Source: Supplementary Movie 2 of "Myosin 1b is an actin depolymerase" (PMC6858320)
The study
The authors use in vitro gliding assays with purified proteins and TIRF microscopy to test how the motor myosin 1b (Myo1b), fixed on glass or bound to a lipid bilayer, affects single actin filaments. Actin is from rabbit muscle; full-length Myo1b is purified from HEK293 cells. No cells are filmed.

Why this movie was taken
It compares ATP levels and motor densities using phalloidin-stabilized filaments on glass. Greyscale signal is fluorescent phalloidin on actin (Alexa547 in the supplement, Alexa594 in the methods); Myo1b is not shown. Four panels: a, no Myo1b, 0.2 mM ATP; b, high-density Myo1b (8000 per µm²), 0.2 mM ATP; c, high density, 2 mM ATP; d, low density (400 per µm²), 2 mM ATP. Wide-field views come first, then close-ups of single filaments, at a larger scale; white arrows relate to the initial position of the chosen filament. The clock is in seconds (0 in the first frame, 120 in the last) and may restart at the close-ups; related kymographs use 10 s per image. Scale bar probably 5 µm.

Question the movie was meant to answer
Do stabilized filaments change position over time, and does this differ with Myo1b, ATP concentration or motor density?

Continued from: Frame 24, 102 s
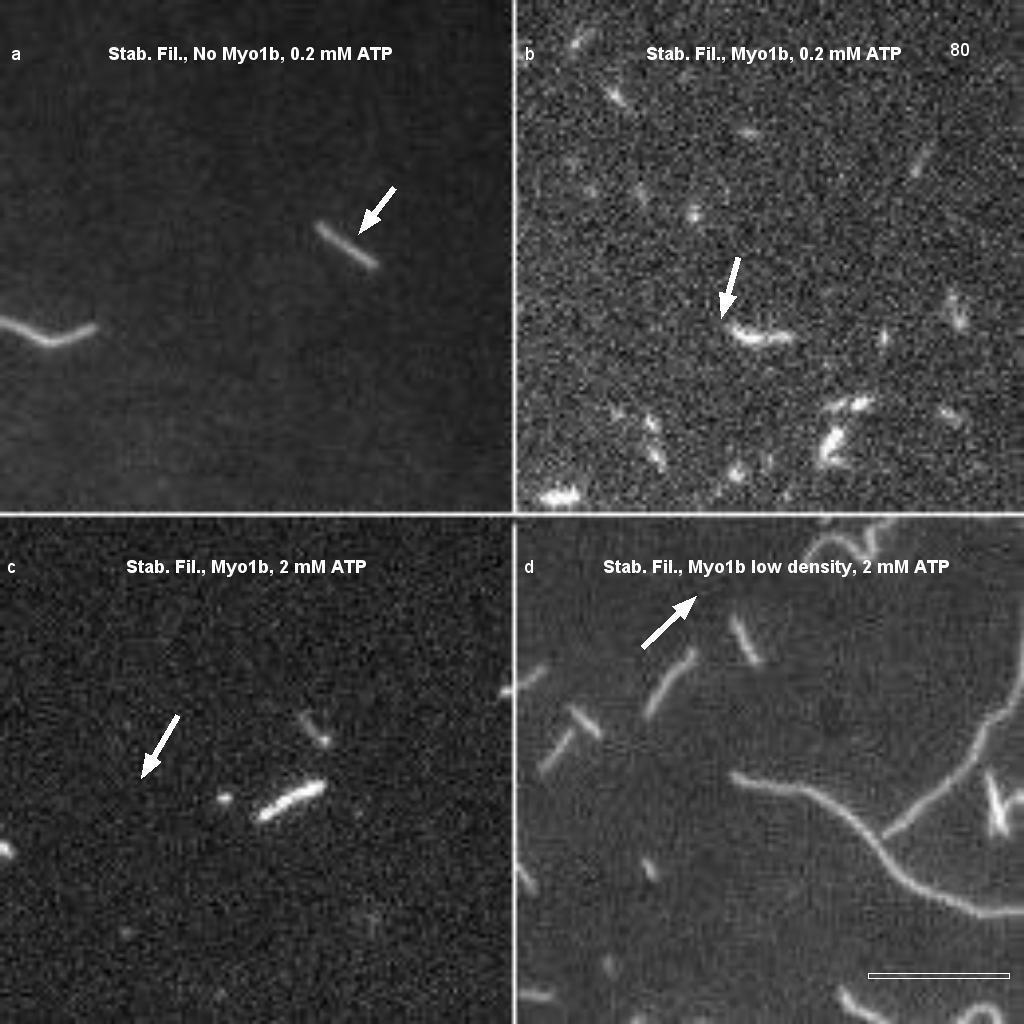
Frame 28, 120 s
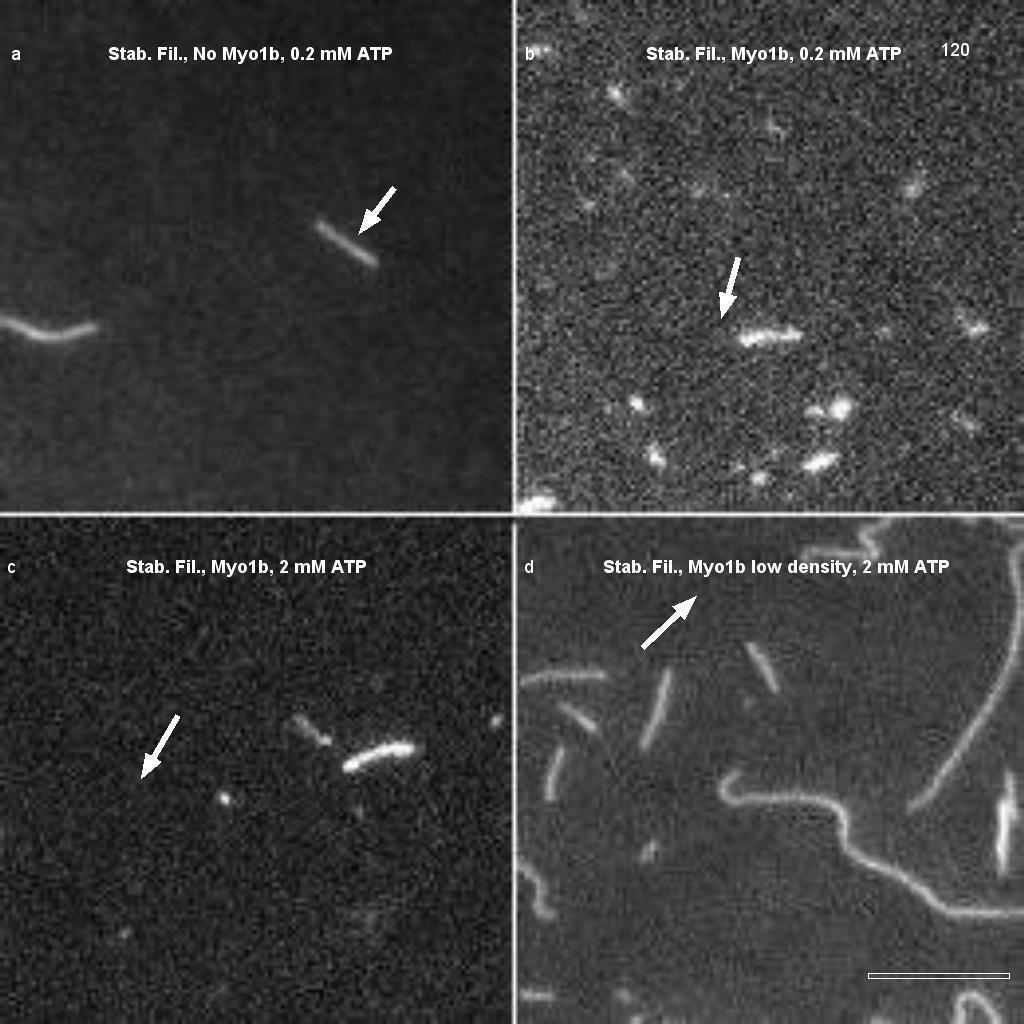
Myo1b carries stabilized filaments whole to the end. On dense motors at 2 mM ATP, both ends of the arrowed filament advance about 3.5 µm in 40 s and its length holds near 2.5 µm, so the density gap widens again. At low density the ends advance together by about 1.2 µm. At 0.2 mM ATP the arrowed filament straightens out of its bend and moves only about 0.3 µm, most of it in the first 10 s, then nearly stalls with its length unchanged, while another travels about 0.8 µm the opposite way, against drift. Over 120 s, the three arrowed filaments average roughly 80, 30 and 20 nm/s if the bar is 5 µm, each only one example.

At low density, the Y-shaped contact comes apart as one filament withdraws about 1.4 µm and straightens, supporting overlap rather than branching. The other hooks at its tip and buckles behind it, probably because motors push against a held front. Both are the wide-field events seen again at closer range, so they do not count twice.

Without Myo1b, the arrowed filament stays put. Motor-driven transport thus explains the position changes, with no visible sign of end shortening.

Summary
Immobilized Myo1b heads bind actin, stroke and release it when ATP binds, pushing each filament lengthwise, presumably pointed end first. Phalloidin blocks subunit loss, so movement should show as whole-filament transport. In the wide fields (0 to 55 s of movie, clock 0 to 120 s), many filaments glided on Myo1b by 18 s, while a large minority on the motor, and nearly all without it, stayed put. By 37 s, some with held fronts buckled into waves as their rear kept coming. At 55 s, two neighbours slid apart in opposite directions, consistent with each following its own polarity. Some filaments landed from solution, mainly at low density, and these should not be counted as gliding. The close-ups (65 to 120 s, clock restarted) replay, at least without motor and at low density, parts of the same recordings. There the arrowed filaments on Myo1b moved with both ends together and nearly constant length: about 9 to 10 µm at high density and 2 mM ATP, 3.5 to 4 µm at low density and 2 mM, and about 2 µm at high density and 0.2 mM, if the bar is 5 µm.

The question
Yes, stabilized filaments change position, and this depends on Myo1b: the movie answers that part clearly (wide fields at 0, 18 and 37 s; close-ups at 83, 102 and 120 s). The arrowed filament without motor stays put, and opposite movements by neighbours argue against drift. This movie has no motor-free control at 2 mM ATP, but the paper's Supplementary Movie 5 helps: with Myo1b in solution or inactivated, at 2 mM ATP, tracked stabilized filaments stay in place.

The ATP and density effects are only modestly supported. The arrowed filaments differ strongly (roughly 80, 30 and 20 nm/s), but the fast one is not typical; linear filaments averaged 50 nm/s in the same group's later Myo1b assay (PMC7522023). Among short moving filaments in the wide fields, dense motors at 2 mM ATP led in the first 40 s (about 50 nm/s, against 33 at 0.2 mM and 33 at low density), then all three converged near 28 nm/s by the end. Faster gliding with more ATP fits ATP-limited detachment, but one field per condition leaves it uncertain, and for two conditions the close-ups are not independent of the wide fields. Small end losses below resolution cannot be excluded.

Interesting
Filaments buckle into waves or hooks when their front stops (37, 55 and 120 s). This probably means motors push against a held tip. I am fairly sure of the compression, less so of the pinning. Anchoring tips deliberately and relating buckle wavelength to motor density would test it and estimate force.

Over a third of the short filaments on Myo1b barely move while neighbours glide, including straight ones on dense motors at 2 mM ATP (0 to 55 s). Inactive, tightly bound heads are likely, but direct sticking to glass is possible. The same group's later protocol already removes inactive Myo1b by spinning it with actin and ATP (PMC7522023). If that was done here, heads that died afterwards or sticking become likelier. Adding unlabelled actin to block dead heads should free these filaments if I am right.

The typical filament at 0 s is shortest on dense Myo1b at 0.2 mM ATP, longer at 2 mM and longest without motor; sparse motors carry short and long ones together. Muscle myosin breaks sliding actin more at high density and low ATP (PMC4995457), so motor-driven breakage is a reasonable guess. Shearing during preparation remains possible, and a hooked filament broke without Myo1b (18 s). Confidence is moderate at best. One filament stock, filmed from landing with and without ATP, would separate these.

